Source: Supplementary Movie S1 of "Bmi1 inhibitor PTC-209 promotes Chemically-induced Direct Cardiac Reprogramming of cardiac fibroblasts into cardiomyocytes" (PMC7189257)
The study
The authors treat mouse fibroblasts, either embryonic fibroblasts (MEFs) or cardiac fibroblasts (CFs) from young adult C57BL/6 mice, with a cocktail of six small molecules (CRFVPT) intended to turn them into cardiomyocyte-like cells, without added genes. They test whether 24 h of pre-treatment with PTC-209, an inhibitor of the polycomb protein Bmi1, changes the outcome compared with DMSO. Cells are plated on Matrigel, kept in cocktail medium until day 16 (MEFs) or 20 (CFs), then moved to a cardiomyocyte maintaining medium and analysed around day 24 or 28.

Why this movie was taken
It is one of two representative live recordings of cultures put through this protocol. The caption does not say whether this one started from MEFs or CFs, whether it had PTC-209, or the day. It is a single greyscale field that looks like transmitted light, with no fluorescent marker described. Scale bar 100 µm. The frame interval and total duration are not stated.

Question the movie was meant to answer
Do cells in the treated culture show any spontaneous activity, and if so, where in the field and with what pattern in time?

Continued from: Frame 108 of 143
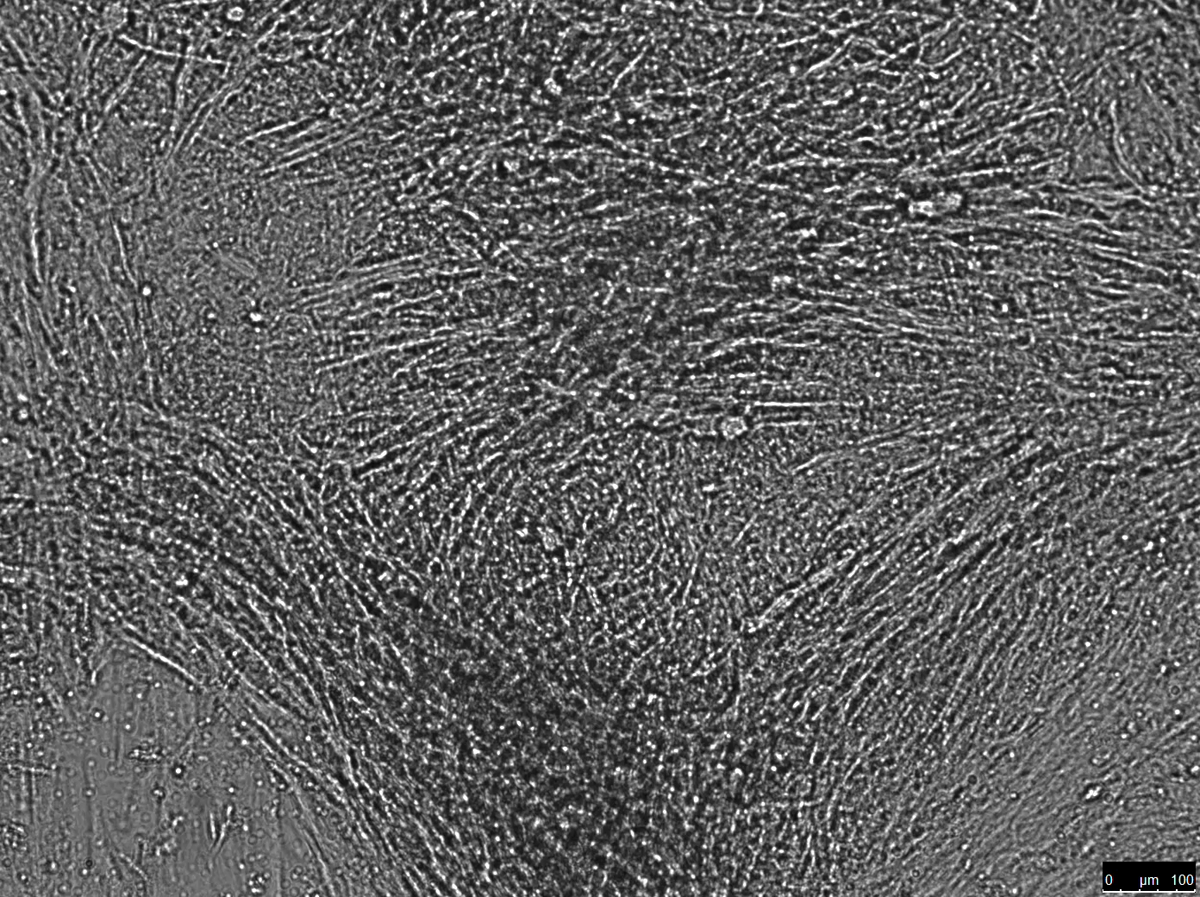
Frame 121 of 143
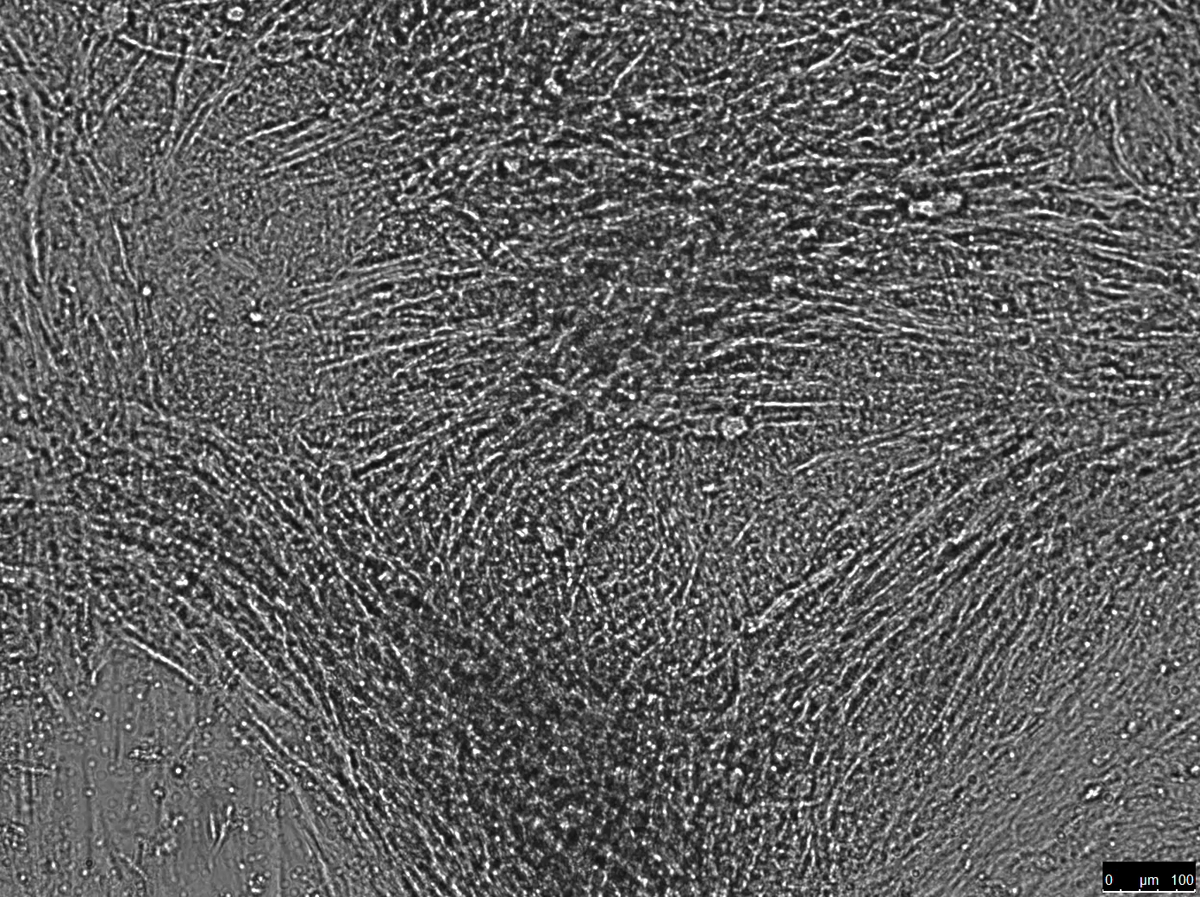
The culture keeps beating with no common rhythm. The upper-central bundle holds its faster pace at frames 111, 116 and 121, while the lower-central flank stays near its usual 6–7 frames with shortening at about 109 and 116. The peripheral bundle fires at 113 and 119, the far horizontal strands at about 110 and 119, and the lower edge of the upper-central layer at 115. At frame 113 the whorl and the inner-arc strip shorten together, compressing the junction between the arc and the whorl.

Frame 121 catches two active zones: the upper-central bundle, and an oblique strand from the central layer into the whorl that has twitched little before. Its late appearance suggests irregular automaticity, or excitation that only sometimes gets through.

One region speeding up while another holds steady argues against a shared external cause, such as a change in temperature or a nudge to the dish, which should affect every patch. Rapid relaxation after each beat also argues against myofibroblast contraction. Local pacemaking in cardiomyocyte-like cells is the best fit, though twitching skeletal-type muscle cells would look similar without markers.

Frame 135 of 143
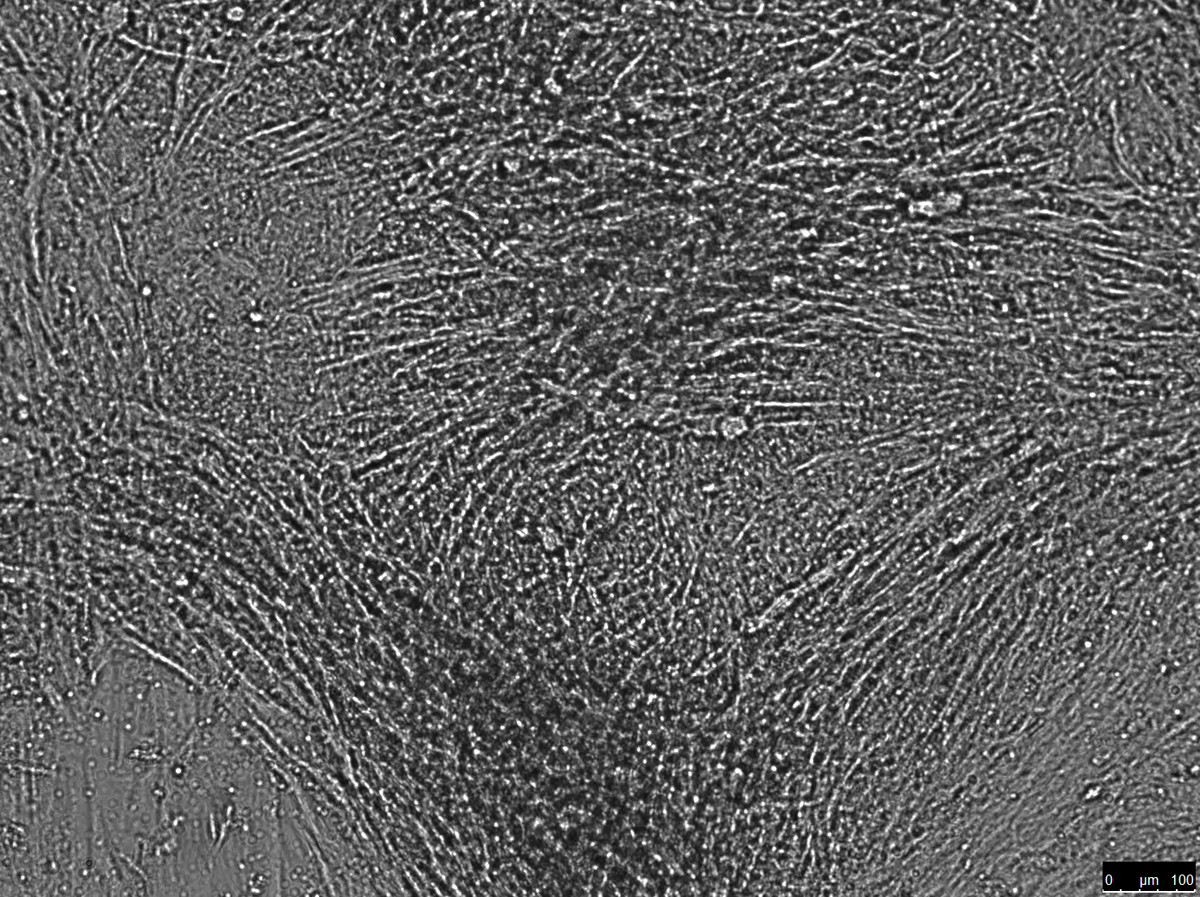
The culture contracts vigorously in this interval. At frame 125 the upper-central bundle, the peripheral bundle and the whorl all shorten. At frame 128 the arc-side strands above the whorl are drawn toward the central layer, and at frame 130 the lower edge of that layer makes the strongest twitch yet seen there, pulling tissue up to about 1.7 µm over a zone several hundred micrometres long. The inner-arc strip follows its own timing at frame 131.

The lower-central flank fires at about frames 123, 129 and 135, so frame 135 again shows it shortened. It remains the most regular site, with intervals of 6 or 7 frames throughout. The upper-central bundle is faster, at 125, 129 and 134.

Motion runs along the strands, with the two ends drawn inward toward a nearly still midpoint. That fits aligned contractile cells pulling on tissue anchored at both ends. Patches coincide no more often than independent rhythms would by chance, so each probably has its own pacemaker and connects to the others mainly through mechanical drag and weak electrical coupling.

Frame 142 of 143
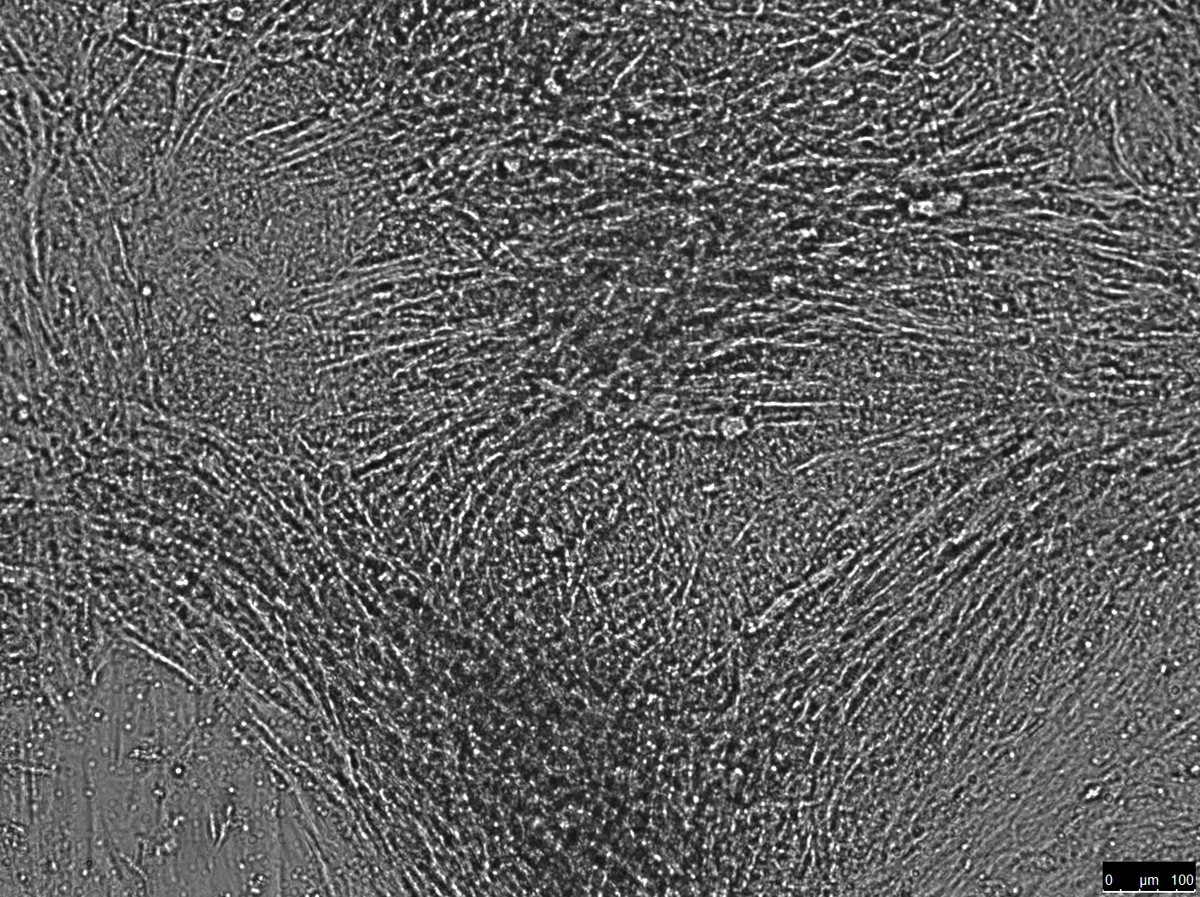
The recording ends with the cells still beating. The far horizontal strands shorten at about frame 137, the lower edge of the upper-central layer at 138, the peripheral bundle at 139 and the upper-central bundle at 140. At frame 141 the strands above the whorl, the whorl and the lower-central flank contract together, and by frame 142 part of this zone has relaxed while the flank remains shortened. The final cell image is therefore mid-beat, not at rest.

The near-successive firing from 137 to 140 should not be read as a travelling wave, because these sites do not keep that order at their other beats. The overlap at 141 may be local coupling around the whorl or chance.

Once the small steady drift is allowed for, resting tissue ends almost where it began. That is expected when every twitch is followed by full relaxation and elastic recoil. The movie thus shows rapid, repeated mechanical activity, while calcium, membrane voltage and sarcomeres remain unreported, so the identity of the contractile cells needs those tests.

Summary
The culture is a crowded, partly multilayered sheet of fibroblast-derived cells in which many separate patches contract and relax spontaneously. In each twitch the two ends of a strand bundle are drawn inward and then recoil. Tissue moves about 0.2–1.8 µm, and most twitches fill only one or two frames. At least ten sites are active from the first frames to the last, including the flank of the thick lower-central mass, the upper-central bundle, the peripheral bundle, the whorl and the strands above it, the strip from the inner arc into the mass, and the far horizontal strands.

Such speed and full recovery fit excitation-contraction coupling: depolarisation, calcium entry and release, sarcomere shortening, then calcium clearance. The movie reports the movement, not the calcium. Much of the sheet between patches appears passive, since the same strands are pulled in opposite directions by units on either side. Bmi1 loss is known to ease cardiac gene expression in factor-driven reprogramming (PMC8247073), but this movie does not say whether these cells received PTC-209.

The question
Yes, the culture shows spontaneous activity. It is multifocal, and the patches are not synchronised. The lower-central flank is the steadiest, shortening every 6–7 frames (mean about 6.6) throughout. The upper-central bundle beats every 6–8 frames at first and about every 5 after frame 97. The peripheral bundle speeds up from about 9 frames to about 6 after frame 49. The strands above the whorl beat about every 11 frames, then every 13–20 after frame 76. The whorl is irregular, the arc fires mainly at frames 70–81, and a patch beside the upper-central bundle stops after frame 44.

Sites coincide no more often than independent rhythms would, and I saw no travelling wave. Rates cannot be given in seconds because the frame interval is unknown, and one-frame twitches mean that some beats may be missed or caught part-way. The free margin and the granular area between whorl and fan scarcely move.

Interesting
1. Neighbouring patches keep different rhythms. Poorly conducting fibroblast-like cells may separate them; in cardiomyocyte–fibroblast networks, fibroblasts slow conduction and synchrony can be lost (PMC3123623). I am confident of the independence and only moderately confident of the cause. Voltage or calcium imaging with connexin 43 staining would test it.

2. Single sites change rate, fall silent or start late while others hold steady. That points to local pacemakers rather than a common disturbance. Which current or calcium process shifts is a guess. Faster recording, with blockers of pacemaker current or of ryanodine receptors, would separate the possibilities.

3. Contractile identity is still open. Cardiomyocyte-like cells are the likely source given the protocol, but skeletal-type muscle cells, or cardiomyocytes carried over from the starting tissue, could also twitch along aligned strands. Troponin T and α-actinin staining, action-potential shape, lineage tracing and untreated cultures would decide. The movie alone cannot credit the cocktail or PTC-209.

